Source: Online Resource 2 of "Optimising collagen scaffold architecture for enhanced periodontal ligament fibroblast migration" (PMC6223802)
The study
The authors make freeze-dried, cross-linked bovine type I collagen scaffolds differing in pore size, pore wall alignment and width of transport pathways, and test how human periodontal ligament fibroblasts move in them.

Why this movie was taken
It is one of six time-lapse movies used to track single cells in the seeding plane. Primary human fibroblasts carrying a red fluorescent label (CytoLight Red lentivirus) were seeded on a scaffold, incubated overnight, and imaged by confocal microscope at 37 °C and 5% CO2, with the seeded face turned down. Red shows the cells; the grey transmitted-light image shows the collagen pore walls. Single panel, labelled "Scaffold 4"; the paper does not explain this number, so which scaffold type and imaging plane it shows is uncertain (possibly I2, an isotropic scaffold with mean pore size 101 µm). The dark area at upper right is not explained. One frame every 2 h; the printed clock runs from 0 to 46 h. Scale bar 100 µm.

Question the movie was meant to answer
How do individual fibroblasts move and what shapes do they take within this scaffold over about two days?

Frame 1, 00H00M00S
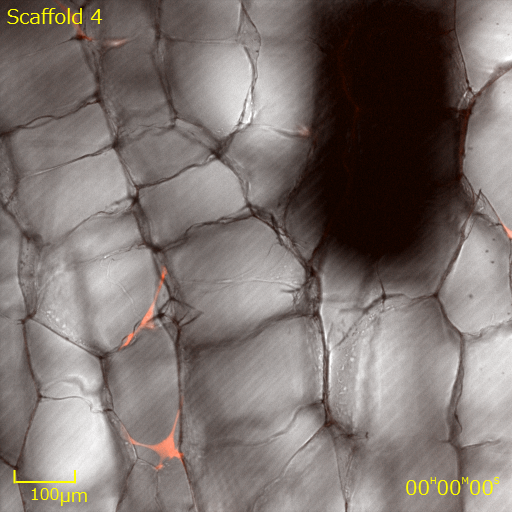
Periodontal ligament fibroblasts normally live stretched among collagen fibres, which they grip, pull on and remodel to keep the tooth anchored. Here they have been given a bare substitute: thin type I collagen walls around fluid-filled pores roughly 100 to 200 µm across. A fibroblast has nothing to hold in the open pore, so it must travel along walls or bridge the gap between them. In fibroblasts generally, it does this by extending actin-driven protrusions, binding collagen through integrins, contracting with actomyosin and releasing its rear. The experiment asks how this architecture steers single cells and shapes them.

After the overnight incubation the cells are already attached and spread, with none of the labelled ones clearly rounded. One fibroblast is a spindle about 150 µm long, lying partly along a wall and reaching toward the next junction. Below it, a multipolar cell sits against a pore wall and sends arms to the walls on either side. Its smoothly concave edges between the attachment points suggest that it is under its own contractile tension. Other labelled cells, seen only in part, also lie on walls or junctions. Cells are sparse, so contact between them should constrain movement little at first. A single frame cannot show which arm, if any, is leading.

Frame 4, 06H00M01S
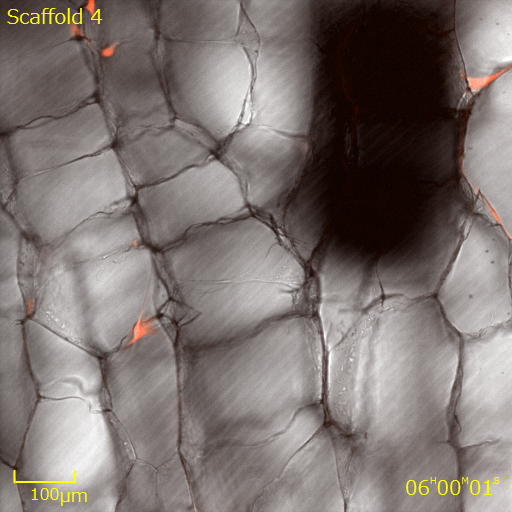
The fibroblasts are migrating by lengthening along a wall, shortening and re-anchoring, and pore junctions are where they change course. The multipolar cell lets go of the far wall, becomes a spindle on the opposite wall within 2 h, then climbs to the junction, its body covering roughly 70-100 µm per 2 h. The upper spindle reaches that junction first, turns onto the neighbouring wall, then reverses by 4 h, trailing a process about 100 µm long and straight across the open pore. That taut tail suggests slow rear detachment while actomyosin pulls the body forward.

The reversal comes as the second cell's tip nears the first, so contact repulsion is possible but unproven; the earlier remark that contacts would matter little now looks too strong. At 6 h both cells have left that junction, and one bright, compact, branched cell sits on the connecting wall about 90 µm away, close to the central junction. It lies where the reversing cell's body was at 4 h, so it is probably that cell; the other has probably left the focal plane.

Elsewhere, a broad cell now occupies a junction on the far side of the dark region. The walls hold their layout, so traction is not visibly reshaping the network.

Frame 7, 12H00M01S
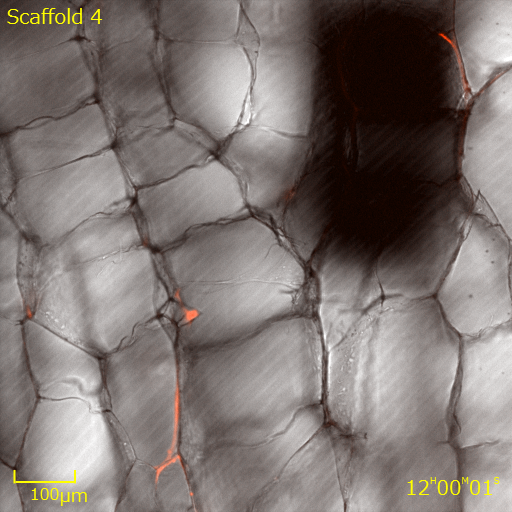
The fibroblasts use the collagen walls as one-dimensional tracks, and the front advances faster than the rear. By 8 h a cell is strung about 220 µm along the wall below the central junction, probably the compact cell of 6 h, with its tip already at the next junction. Over the following 4 h that end thickens while the rear shortens toward it, consistent with firm anchorage at the front and contractile retrieval of the tail. By 12 h the front forks onto both outgoing walls, as if testing two routes before one protrusion dominates.

A second cell appears at the central junction at 10 h, perhaps the one lost earlier from the focal plane. Its spike into the pore is withdrawn by 12 h into a compact body tethered to the wall, possibly because the spike found no lasting anchorage.

Beyond the dark region, a slender cell apparently climbs through successive junctions at about 50 µm per hour, while the broad cell leaves view.

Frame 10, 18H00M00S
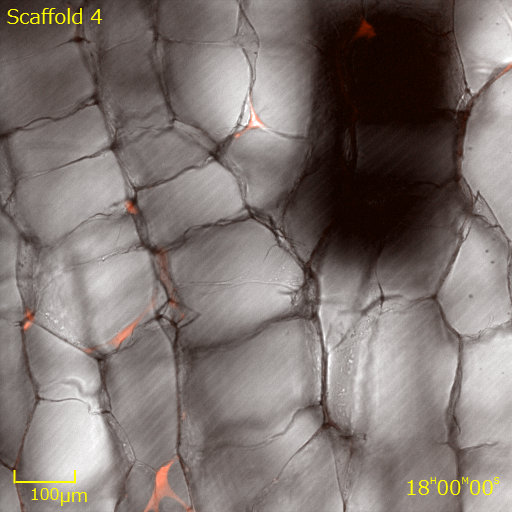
The fibroblasts switch between two shapes that follow the local architecture: a spindle on a single wall, and a star where several walls lie within reach. The forked cell retrieves its long tail by 14 h, but neither branch wins as I had suggested. Instead it spreads across the small pore below the junction on several arms with concave edges, and by 18 h it has dropped one arm but barely travelled. Opposing traction at several adhesions probably holds it in a tug-of-war. On crossed synthetic fibres, skin fibroblasts likewise anchor, turn or bridge where fibres meet, depending on their spacing (PMC12300551).

The compact cell at the central junction regains traction, becoming a spindle on the wall above by 14 h. Signal one or two junctions farther up at 16 h may be the same cell, although the 18 h signals there suggest two cells.

Beyond the dark region, the climbing cell seems to turn at the top and extend a process sideways by 14 h. Its body then recoils about 30 µm by 16 h before moving the other way, about 130 µm by 18 h if it is one cell. Other cells appear on walls and junctions, probably entering from other depths, so tracks in this plane miss vertical movement.

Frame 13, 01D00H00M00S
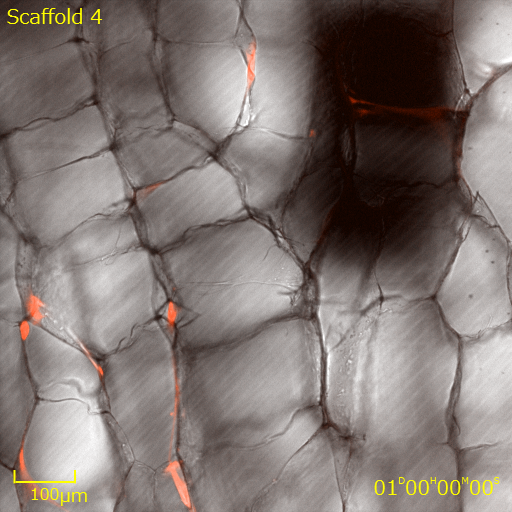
The fibroblasts explore by repeatedly reversing, and a star-shaped stance proves temporary. The lower star cell extends up the wall above it by 20 h and its body reaches the junction by 22 h. By 24 h it has dropped its side arms and lies back below as a spindle, so the tug-of-war can be broken. A thin process runs along the wall between it and the nearly stationary cell at the central junction, but its owner is unclear.

To the left of that cell, a fibroblast hangs across a pore on long, taut arms at 20 h, cups the junction below by 22 h, then slides past it as a thin streak. The upper cell moves down one junction, then back up about 140 µm in 4 h. A cell from beyond the dark region stretches about 190 µm along a crossing wall.

At the far left junction one compact signal becomes two bodies. Division is possible, but no mitosis was captured, and overlapping cells or arrival from another depth would look the same.

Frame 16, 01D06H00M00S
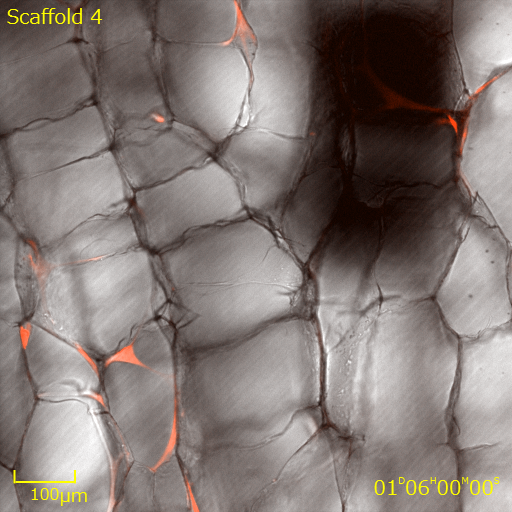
The fibroblasts hold contrasting states on the same collagen: parked, shuttling and suspended. The two far-left bodies behave independently. One stays a compact teardrop for 6 h, while the other climbs about 80 µm in 2 h and stretches along a thin crossing strand. By 30 h it has drawn back, leaving a long process on that strand, perhaps because the forward hold failed. Their separation does not settle whether they were daughters.

In the dark region, the cell from the crossing wall swings onto the wall at its far end by 26 h and fills that corner at 28 h with one arm on each wall. By 30 h it is slung across the open pore, its concave edge joining that wall to the junction on the other side. Two pulling anchors would give this curve.

The long-stationary central-junction cell blurs at 28 h and is gone by 30 h. A three-armed cell now in the pore beside it may be the same one, about 100 µm on. The lower spindle's signal also resolves into two cells, one curving across a pore corner, probably suspended under contractile tension.

On the left, cells reach both ends of a loose collagen fold by 26 h. The fold distorts most at 28 h, its lower strand displaced about 7 µm, and largely regains its shape by 30 h, so traction probably deforms slack collagen while the main network holds.

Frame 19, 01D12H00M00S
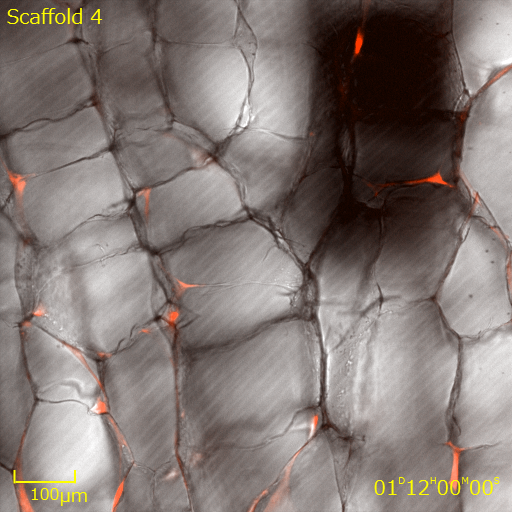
The fibroblasts change direction by placing a protrusion first and moving the body later. On the right wall, one cell creeps downward while compact, curls a tip round the next junction by 34 h, and by 36 h its body is on the crossing wall with a process over 100 µm long. The cell slung across the dark pore probably lost one hold, because a dense spindle sits on the opposite wall by 34 h, with a second, smaller body beside it.

By 32 h, the curved lower cell has apparently become a straight spindle across its pore, as expected if it pulls between two anchors. A cell spreads as a thin sheet in the pocket beside the central junction, then elongates. By 36 h, a compact cell sits there while another sends a spike along a fine strand, so even slender collagen can guide protrusion. Their identities are uncertain.

The far-left teardrop rounds up: at 32 and 34 h it is a near-perfect disc about 20-25 µm across. By 36 h the disc is gone, with small specks where it was and a separate bright signal just above the junction. Mitosis, death or detachment could explain this; in other cells, partial loss of adhesion is enough to trigger rounding (PMC10165398). The former neighbour probably keeps climbing.

The loose fold has returned to its resting shape by 32 h and keeps it, although a compact cell still sits at one end, so its deformation was elastic.

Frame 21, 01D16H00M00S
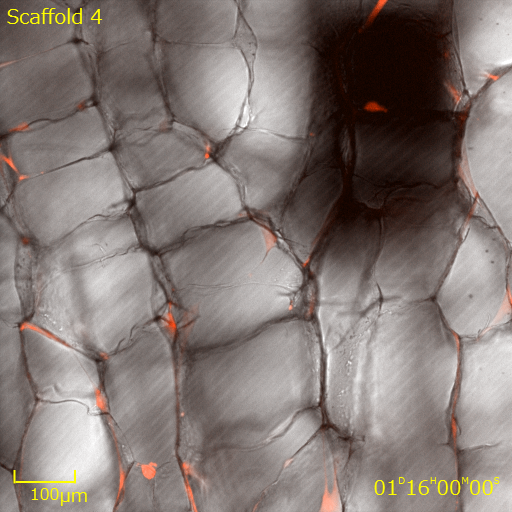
The fibroblasts can cross an open pore by strung-out extension, using slender collagen for a first hold but not simply following it. The cell that had sent a spike along the fine strand has probably crossed by 38 h: a triangular body lies on the far wall, about 160 µm away, with one arm on a short collagen spur hanging from that wall. The trailing signal runs straight back toward the central junction at about 25° to the strand and crosses it, so the tail is a taut chord, perhaps helped by a fainter oblique strand. By 40 h the chord is gone except for a tiny labelled fleck, consistent with a front hold followed by retrieval of the tail. A compact cell still holds the central junction.

On the left, a triangular cell gripping one end of the loose fold's lower strand pulls it about 15 µm out of line at 38 h. The strand is back by 40 h when that cell has gone, the clearest sign of reversible traction so far.

On the lower right wall, a cell drops its side arm and stretches upward, its signal reaching the next junction.

In the dark region, a smaller body again lies beside the dense spindle at 38 h. By 40 h one body is on the crossing wall and another leaves at the top, so two cells are likelier than a new division.

Near the lower edge, a spread cell at 38 h is probably the rounded, lobed one at 40 h, the second to round after the far-left cell. Mitosis, detachment or early death could explain it.

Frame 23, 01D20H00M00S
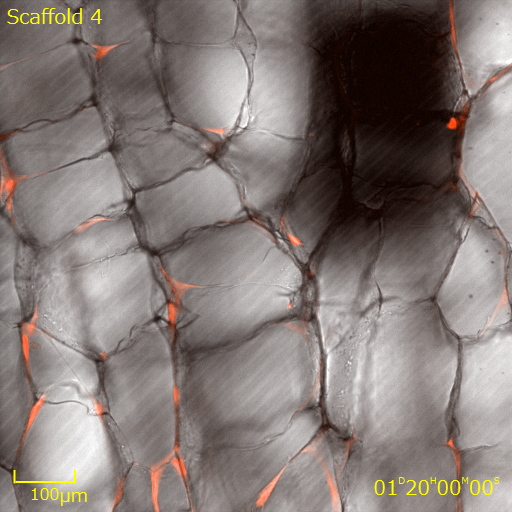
The fibroblasts are repeating stretch-and-retrieve cycles, and several now share junctions. The clearest cycle is in the dark region: a compact body becomes a straight spindle about 100 µm long on the crossing wall by 42 h. By 44 h a dense body sits against the far wall, about 130 µm from its 40 h position, as expected if a front hold is followed by retrieval of the rear.

The rounded cell is no longer in its place at 42 h; a lobed signal about 80 µm away at the lower edge may be that cell, still poorly spread. Thin processes occupy the neighbouring junction, and by 44 h two well-spread cells sit there. Respreading after division is possible, but neither mitosis nor identity is established.

At the central junction, the parked signal elongates and a triangular cell appears above it, with an arm on the fine strand. This is almost the stance seen there before the earlier crossing, so the strand may again offer a first hold.

On the left, the spindle probably turned the corner onto the wall below. The loose fold crumples as another cell sits at its end at 42 h, its lower strand pulled about 10 µm. Both recover by 44 h as that cell elongates away, a second round of reversible local traction.

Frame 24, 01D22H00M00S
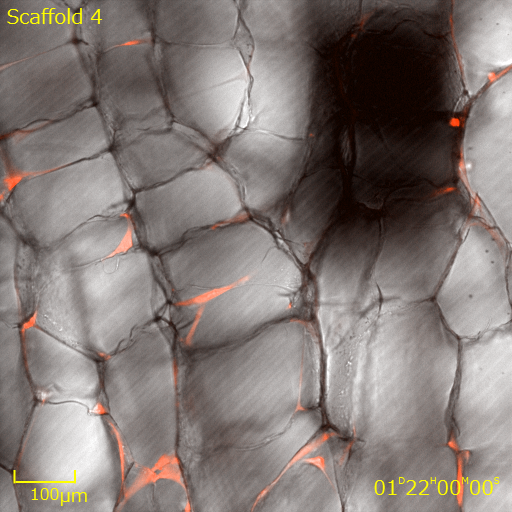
The fibroblasts are still exchanging holds at 46 h, so migration in this plane has not settled into stable residence. The two cells at the central junction have left their former positions. A spindle about 130 µm long now reaches into the pore, rooted near the junction and crossing the fine strand at about 20° rather than lying along it. It follows almost the same line as the tail of the cell that crossed at 38 h, so this route may be reused, guided by a fainter strand or by what the first cell left there; it has not yet reached the far wall. A separate-looking process bridges toward the wall below and could be the formerly parked cell or a branch.

On the left, a cell that lay along a wall is now probably the triangular one held between two walls about 60 µm away. Near the lower edge, cells sharing a junction form a broad sheet across a small pore; their boundaries are unclear. The loose fold changes shape as the neighbouring spindle disappears, again consistent with local traction, while the main walls hold.

The compact body beside the dark region barely moves, so parking and rapid reshaping still coexist.

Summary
Periodontal ligament fibroblasts move through this scaffold by gripping collagen walls, stretching to a new hold and retrieving the rear, probably with integrin adhesions and actomyosin, neither of which is labelled. At 0 h the few labelled cells are already spread. By 6 h the multipolar cell has become a spindle and climbed to a junction, while another has turned there and reversed. Between 8 and 12 h a cell strung about 220 µm along a wall shortens toward its front and forks; by 18 h it is a star held across a small pore, a stance it abandons by 24 h. From 24 to 36 h some cells park for hours while others shuttle or hang across pores, and one parked cell rounds up at 32-34 h and is then lost. Around 38-40 h one cell probably crosses an open pore, another drags a slack strand about 15 µm aside, and a second rounded cell appears near the lower edge. By 46 h many more cells are in view, several sharing junctions, and migration continues. The main walls keep their layout throughout.

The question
The movie answers partly. Shape is clear: fibroblasts are spindles on single walls (8-10 h), stars or triangles where several walls are within reach (16-18 h), compact bodies while parked (20-30 h), and occasionally round (32-34 and 40 h). Movement is intermittent, guided by walls and often reversed at junctions; the clearest cell covered roughly 70-100 µm per 2 h early on, while others stayed put for hours (the central junction at 20-26 h, the far left at 20-34 h). Individual paths are less certain, because 2 h intervals and a single plane let cells swap, overlap or change depth, especially after 30 h. With one scaffold, the movie cannot show whether pore size or alignment causes this behaviour.

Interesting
1. Labelled area rises about fourfold and separate labelled bodies from about 5 to about 22 between 0 and 46 h. The labelled cells do not become clearly brighter, so stronger expression alone is unlikely, though dim cells may have become visible. Labelled area also rises in three companion movies, so the increase is not peculiar to this scaffold. Division and arrival from other depths or the sides remain open; no mitosis was captured, and the rounded cells are only candidates. Z-stacks every 10 min with a nuclear label, with and without a proliferation inhibitor, would separate these.

2. A cell first grips a fine strand (36 h) but its tail then spans the pore obliquely across that strand (38 h), and a later spindle takes nearly the same line (46 h). I am moderately sure of the crossing, less of what guides it: a fainter oblique strand, residue of the first cell, or simply the shortest chord between holds. Laser-cutting selected strands and comparing crossing routes would test this.

3. A loose collagen fold and its lower strand deform as cells come and go (26-30 and 38-46 h) and recover in between (32-36 and 44 h), while the main walls hold. The strand shifts about 15 µm at 38 h with a cell attached and is back by 40 h when that cell has gone, so I am fairly sure that cell pulling is the cause; common drift is only about 8 µm over the whole movie and gradual. Beads on the collagen with blebbistatin washout, plus cell-free controls, would test traction.

